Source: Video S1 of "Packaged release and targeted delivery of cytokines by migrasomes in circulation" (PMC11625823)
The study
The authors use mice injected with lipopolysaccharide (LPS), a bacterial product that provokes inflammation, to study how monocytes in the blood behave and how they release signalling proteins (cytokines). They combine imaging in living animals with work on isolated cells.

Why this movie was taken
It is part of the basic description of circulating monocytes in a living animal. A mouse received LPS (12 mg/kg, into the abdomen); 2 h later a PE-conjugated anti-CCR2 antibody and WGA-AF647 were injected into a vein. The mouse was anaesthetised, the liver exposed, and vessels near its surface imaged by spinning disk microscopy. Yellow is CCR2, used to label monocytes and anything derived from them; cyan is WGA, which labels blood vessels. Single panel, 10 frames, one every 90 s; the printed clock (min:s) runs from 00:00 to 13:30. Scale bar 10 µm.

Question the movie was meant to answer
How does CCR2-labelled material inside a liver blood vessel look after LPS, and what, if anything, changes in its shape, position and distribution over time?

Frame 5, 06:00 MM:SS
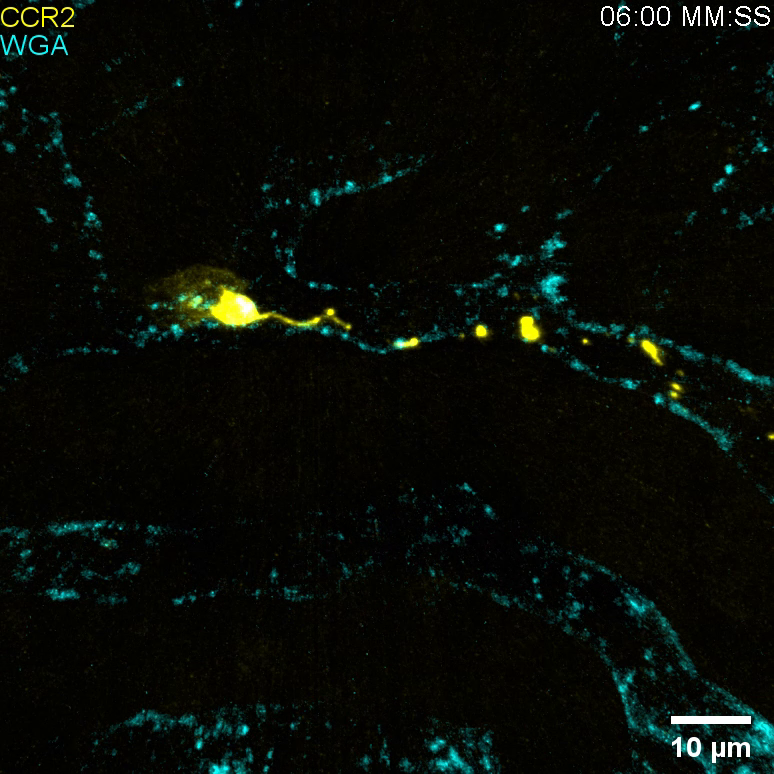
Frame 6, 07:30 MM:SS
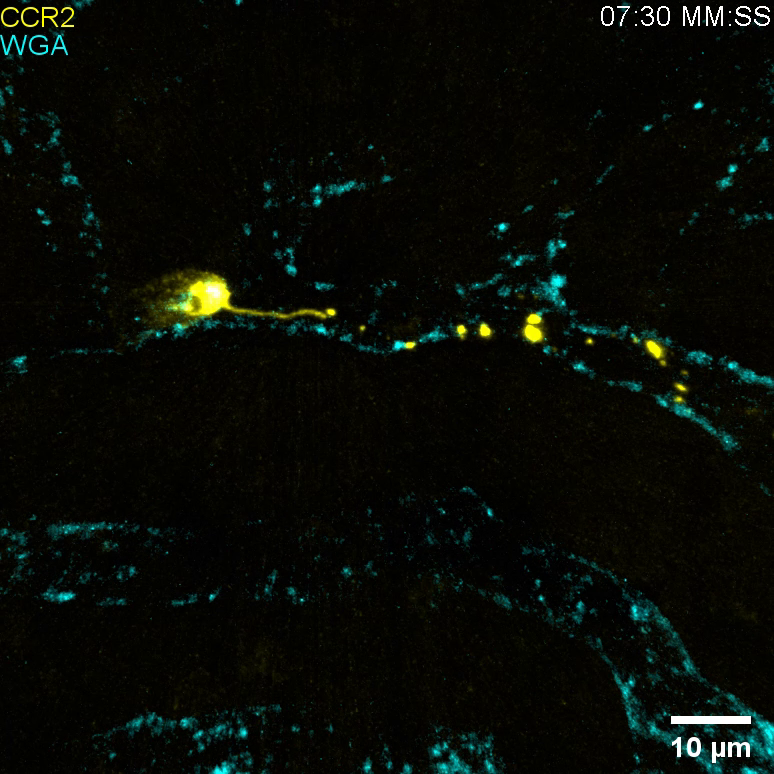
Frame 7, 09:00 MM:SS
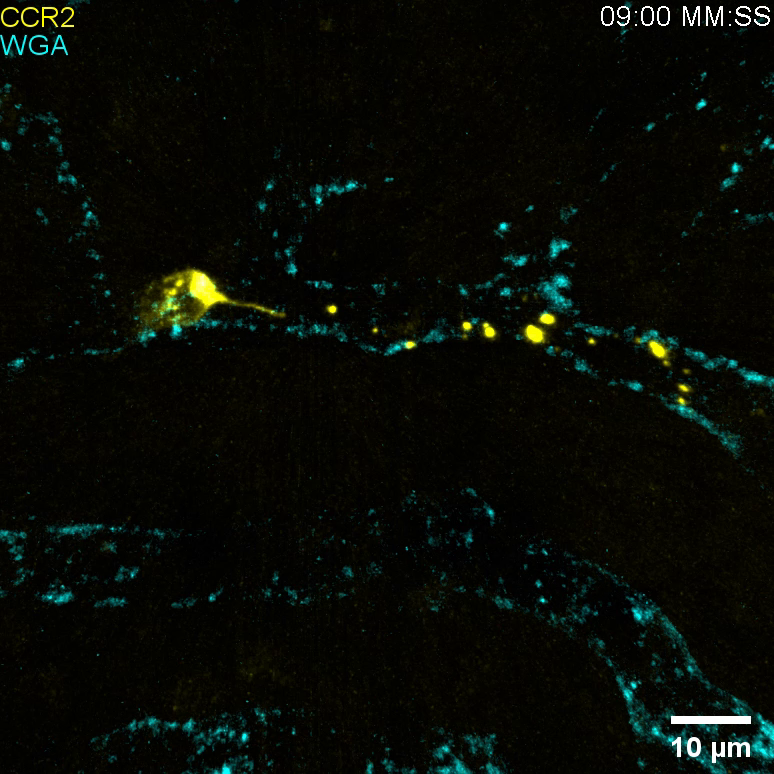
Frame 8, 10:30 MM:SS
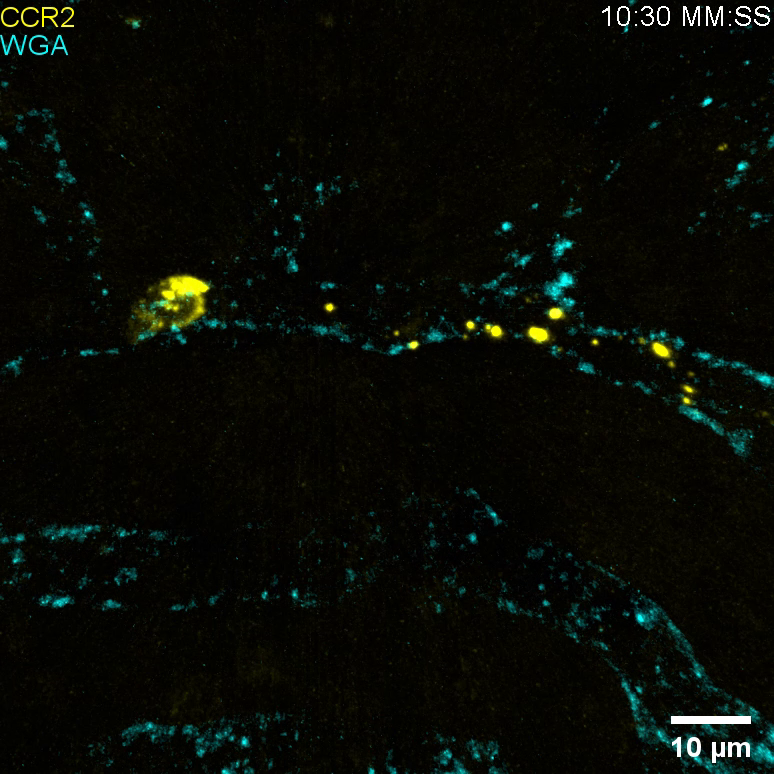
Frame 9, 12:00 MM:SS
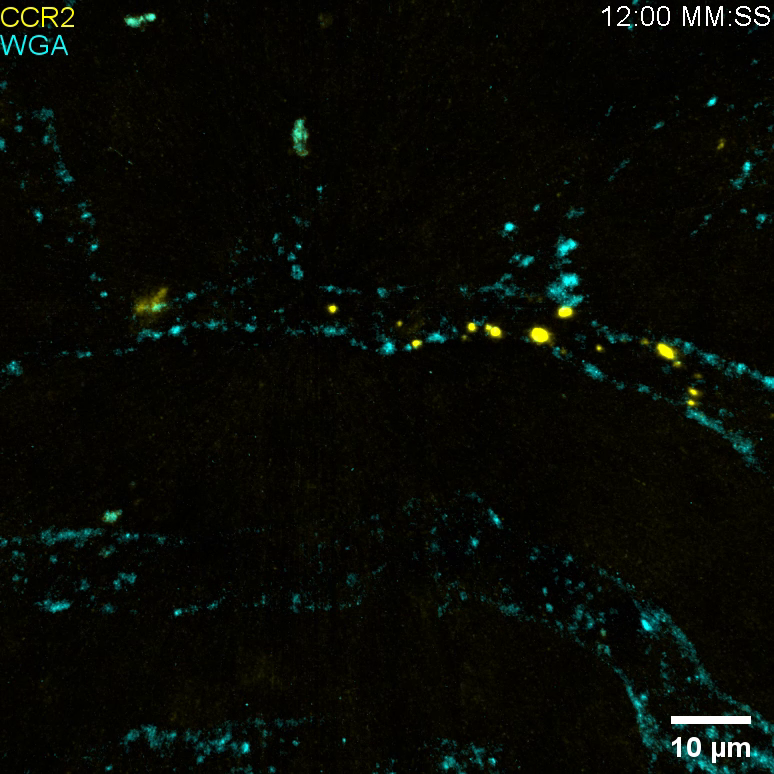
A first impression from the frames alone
Shed pieces that move seem to travel toward an older neighbour and stop beside it. Seen: between 06:00 and 07:30 the rod shrinks and a new body appears next to the former tether swelling. The smallest spot, shed by 07:30, shifts over the next two intervals toward the rod and then nearly stops close to it. In both cases the place of arrest is next to a piece that had been the neighbour on the same tether. Inference: an invisibly thin strand may still join the pieces and pull them together by recoil. Otherwise flow may carry loose pieces to sticky sites. A strand would mean that apparently free pieces remain mechanically linked.

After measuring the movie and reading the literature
Shed cell pieces drift; neighbour attraction not shown
Three pieces shed by one crawling monocyte in a mouse liver vessel shift by a few micrometres, but only one of the three clearly settles beside an older piece, which crowding alone would often produce, and no connecting strand was detected.

Not tested, and needed for any cause: blood flow was not measured, the movie has one frame per 90 s, and no strand was cut or imaged at high resolution. All counts below come from one cell.

A monocyte crawling through a liver vessel draws out a tail that breaks into CCR2-labelled pieces. The first reader proposed that pieces which move later head for an older neighbour from the same tail and stop beside it, perhaps pulled by an invisible strand.

Three pieces move. Between 06:00 and 07:30 a rod loses about half its signal and a body of equal signal appears 6 µm away, about 3 µm from an older swelling. The rod is the likely source, but saturation limits the measurement and the journey was not seen. The smallest spot travels about 5 µm against the wall. It approaches the rod from 6.3 to 2.6 µm, then slows, turns aside and fades, ending at 3.45 µm and still moving. A third piece, overlooked before, leaves its immediate neighbour, the gap growing from about 1.6 to 4 µm. So the rule holds clearly for one of three, is ambiguous for one and fails for one.

One such ending is unremarkable: about 93% of the trail lies within that distance of an older piece, or 75% of the relevant stretch if a faint dot is ignored.

The strand is not supported. A weak glow along the rod-to-body line came from vessel stain bleeding into the CCR2 display; after correction it is gone, while a visible tether still stands out. A very dim or short-lived strand cannot be excluded, and the body-to-swelling gap was too close to test. The first two steps of the spot point at the rod and it then slows, which recoil would also allow; its larger second step and its turn do not fit.

All three movers shift back along the vessel, away from the cell. Weak drag with intermittent sticking is my preferred account, but three pieces from one cell cannot establish it. Most other pieces moved about 1 µm or less against the wall.

In S2 one body may have moved but stopped short of a cluster. In S8 one piece splits from its partner and passes a dim dot. Neither is a clear repeat.

The paper shows event 1 in Fig. 1a without discussing motion; the supplement text adds nothing on it. The nearest known result is beads moving and merging along visible retraction fibres in vitro. Nothing firm remains as new.

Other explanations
STRAND RECOIL (about 12%). For: new body ends near its former neighbour; the spot's first two steps point at the rod (cos 0.99, 0.97) and it then slows. Against: a raw excess on the rod-body line (z 2.6-5.0) disappears after correcting WGA bleed-through (0.3 to -4.7 units, frames 6-10), while a visible tether gives 105 units, z 10.6. The spot-rod line keeps 5-7 units in frames 6-7 (z at most 1.8) and none in frame 8. An added 20-unit strand gave z about 12; a strand below about 10 units, or one already snapped between frames, would be missed. The second step exceeds the first and the piece then turns. The body-to-swelling line itself was not tested because the two glows overlap.

CARRIED OR TAKEN UP BY ENDOTHELIAL OR KUPFFER CELLS (about 15%): fits slow sideways motion and fading; no marker.

NEW BODY FROM BLOOD OR ANOTHER DEPTH (about 15% for event 1 only): path unseen; signal balance argues against.

PURE TISSUE DRIFT OR DISPLAY ARTEFACT (under 5% for the spot and upper lobe): local wall shift at the spot is at most 3 px per frame against steps of 14 and 20 px; wall matching is poorer in frames 8-9 (correlation 0.66).

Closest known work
Nearest: PMC9950420 (passages opened): puncta move along retraction fibres and coalesce, and swellings move along model tubes. Same: beads moving along a tether. Differs: there the strand is visible and in vitro; here none is detected. Nothing firm is left as new.

PMC4928115 (passages opened): broken neutrophil tethers bear load, align with streamlines and land within hundreds of ms. Same: broken tether material moved by flow then landing. Differs: neutrophils, flow chamber, much faster.

PMC11625823 (source, opened): detached particles and adherence to inflamed vessels; no motion of single pieces.

PMC8230032 (passages opened): tether breakage review; no approach to neighbours in the passages read.

PMC11251984 (abstract only): neutrophil migrasomes accumulate at injury.

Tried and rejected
The raw rod-body strand signal (z up to 5.0) vanished after bleed-through correction. Splitting of the swelling or big pair as source of the new body: neither lost signal. Assigning the moved part to one end of the rod: both halves (16.2k, 21.2k) fit the 18.7k loss. Raw rightward shift of all pieces as evidence of flow: mostly wall drift, so only three movers are counted. My earlier wording that the spot plainly did not stop near the rod was narrowed, because it slows there. My earlier wall-drift figure for the spot (under 2 px) was raised to 3 px. The earlier statement that the S8 mover was unidentified was replaced after viewing it.

